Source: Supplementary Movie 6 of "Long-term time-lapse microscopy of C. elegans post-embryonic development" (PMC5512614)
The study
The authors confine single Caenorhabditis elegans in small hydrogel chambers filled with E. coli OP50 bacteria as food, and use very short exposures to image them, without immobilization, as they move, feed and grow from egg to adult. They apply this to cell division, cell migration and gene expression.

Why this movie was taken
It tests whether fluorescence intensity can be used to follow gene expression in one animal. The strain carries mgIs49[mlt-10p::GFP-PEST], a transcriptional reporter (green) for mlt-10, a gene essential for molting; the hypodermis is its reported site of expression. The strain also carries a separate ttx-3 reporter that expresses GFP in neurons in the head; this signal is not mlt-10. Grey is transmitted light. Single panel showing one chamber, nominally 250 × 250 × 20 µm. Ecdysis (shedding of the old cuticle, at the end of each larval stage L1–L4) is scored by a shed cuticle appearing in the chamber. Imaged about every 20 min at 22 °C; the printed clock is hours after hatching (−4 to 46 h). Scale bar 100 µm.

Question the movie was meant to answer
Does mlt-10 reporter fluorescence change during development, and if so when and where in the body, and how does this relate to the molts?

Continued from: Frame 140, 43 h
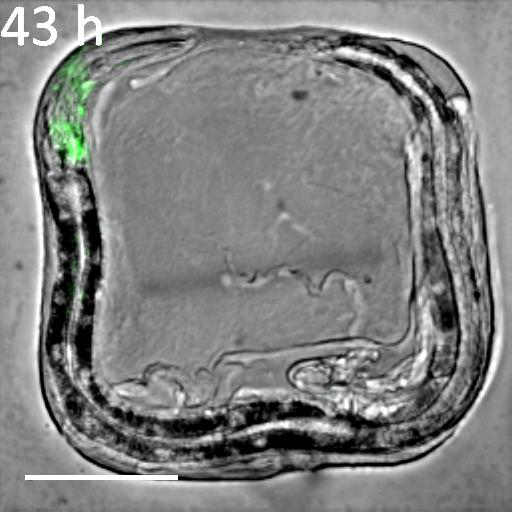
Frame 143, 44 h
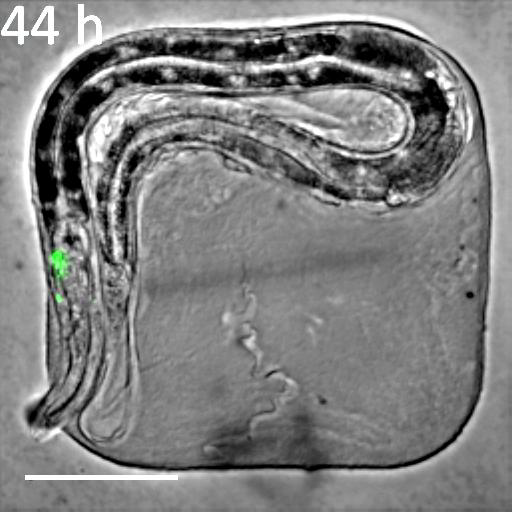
The hypodermis has now cleared its fourth mlt-10 pulse from the head, completing the shut-off across the young adult. The patchy signal around the pharynx first shrank to faint haze and specks, then vanished, leaving a compact patch beside the rear of the pharynx and a small spot farther forward. These keep their arrangement as the head changes place and posture, so they are almost certainly ttx-3 neurons, as in earlier silent phases. The 43 h patchiness was therefore real GFP loss, with PEST degrading protein that is no longer being replaced.

Earlier onsets came about every 9 h, so another pulse would be due around now if the larval rhythm continued. In other work the molting oscillation stops in adulthood (PMC7370751), but this silence is still too short to show that here.

The animal turned around once, circled most of the chamber head first, and now folds back on itself with its snout beyond the chamber. Its anterior intestine remains dark; no embryos are evident.

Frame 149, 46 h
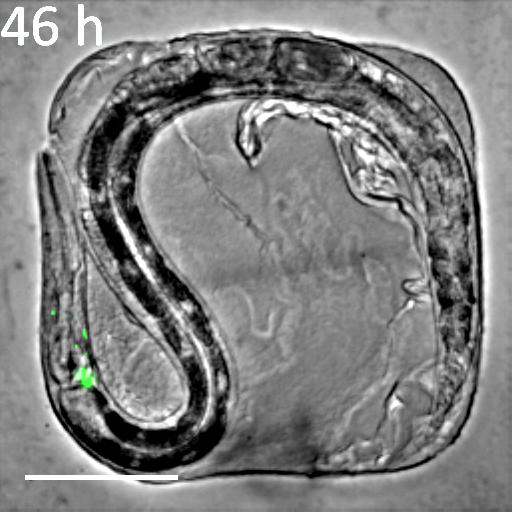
The hypodermis has kept the mlt-10 promoter off since 44 h: only a compact patch and a few specks, fitting the ttx-3 neurons, show in the head, shifting with its roll. Counting about 9 h between onsets, a fifth larval-type pulse is overdue. Counting from ecdysis, earlier pulses began after roughly 4 to 5 h, a delay that has only just been completed, so the movie agrees with the oscillator stopping in adulthood (PMC7370751) without proving it.

The young adult's resources are probably turning to reproduction. Large, sharply bounded cells, roughly 50 µm long and rounded or boxy, now stand out beside the intestine near and behind mid-body; when the flank is favourable, one lies on each side of a dark wedge of gut. They fit proximal oocytes of the two gonad arms, though early embryos are possible. No laid eggs are visible.

The animal keeps crawling and folding, dragging its old cuticles. Over the whole movie, four larval pulses each preceded a molt and faded around ecdysis, in addition to the embryonic one.

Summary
The hypodermis of one *C. elegans* secretes the cuticle and must replace it four times as the animal grows. It switched the mlt-10 promoter on and off in time with that work, and the PEST tag let GFP clear within hours once synthesis fell.

A first pulse filled the embryo from −3 to −1 h, was already falling before hatching (between −1 and 0 h), and was essentially gone by 1 h. Larval pulses began near 9, 17, 26 and 35 h. Shed cuticles first appeared at 13, 21, 30 and about 41 h, each absent one frame earlier. Before each ecdysis the animal lay nearly still for a while, and before the last it also rolled repeatedly, fitting lethargus. Between pulses, GFP persisted only in the presumed ttx-3 head neurons, the larva fed and grew, and its gut darkened; the gut paled again toward every molt. The vulva formed during L3–L4. The last pulse faded from the trunk first and from the head by 44 h. The young adult, roughly 850 µm long, stayed silent to 46 h, with probable oocytes beside its gut.

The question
Yes: reporter fluorescence changes strongly. It rose about 4 h before each of the first three larval ecdyses and 6 h before the fourth. It peaked less than an hour before the first three but about 2.5 h before the last, then cleared before the next pulse. The movie answers "when" clearly: silence at 3–7 h, brightness at 9 and 11 h, a shed cuticle at 13 h, and clearance by 16 h show one cycle; 20–22, 28–30 and 37–44 h show the repeats. "Where" is answered partly. Signal spans nearly the whole body, except a dim snout, and bright margins fit hypodermis (28, 37 h), but cells aren't resolved. In L4 it is strongest at the anterior gut, the vulva and the tail. At 46 h only the ttx-3 pattern remains. One animal shows correlation, not that mlt-10 drives molting.

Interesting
1. The embryo ran a pulse without a molt, and the next one came about 12 h later, a longer gap than the 8–10 h between larval onsets. mlt-10 may serve the making of the first cuticle, and the gap fits an oscillator that starts in embryos and pauses after hatching (PMC7370751). The pulse and gap are clear, the function a guess. Imaging a cuticle collagen reporter alongside mlt-10, and mlt-10 loss in embryos, would test it.

2. Expression is regional. Head and tail led in the second and third pulses; in the fourth, tail and mid-body lit first, then the head, with the anterior and posterior trunk later and weaker. The dim posterior stretch stayed at the same body position when the L4 rolled over and gut and gonad changed sides, so masking is an unlikely cause. The trunk also cleared first. I am fairly sure of the pattern in L4, less of the earlier stages. Live nascent-transcript imaging with a hypodermal nuclear marker would separate timing from amount.

3. Onsets stayed about 9 h apart, yet the last pulse ran about 6 h before ecdysis and had halved by the time the cuticle was shed. Pulse and shedding may be timed separately, perhaps because the adult cuticle takes longer to build; in other work the fourth intermolt and molt are also extended (PMC7370751). Confidence is moderate, from one animal; many animals, with ecdysis and pharyngeal pumping scored every few minutes, would test it.

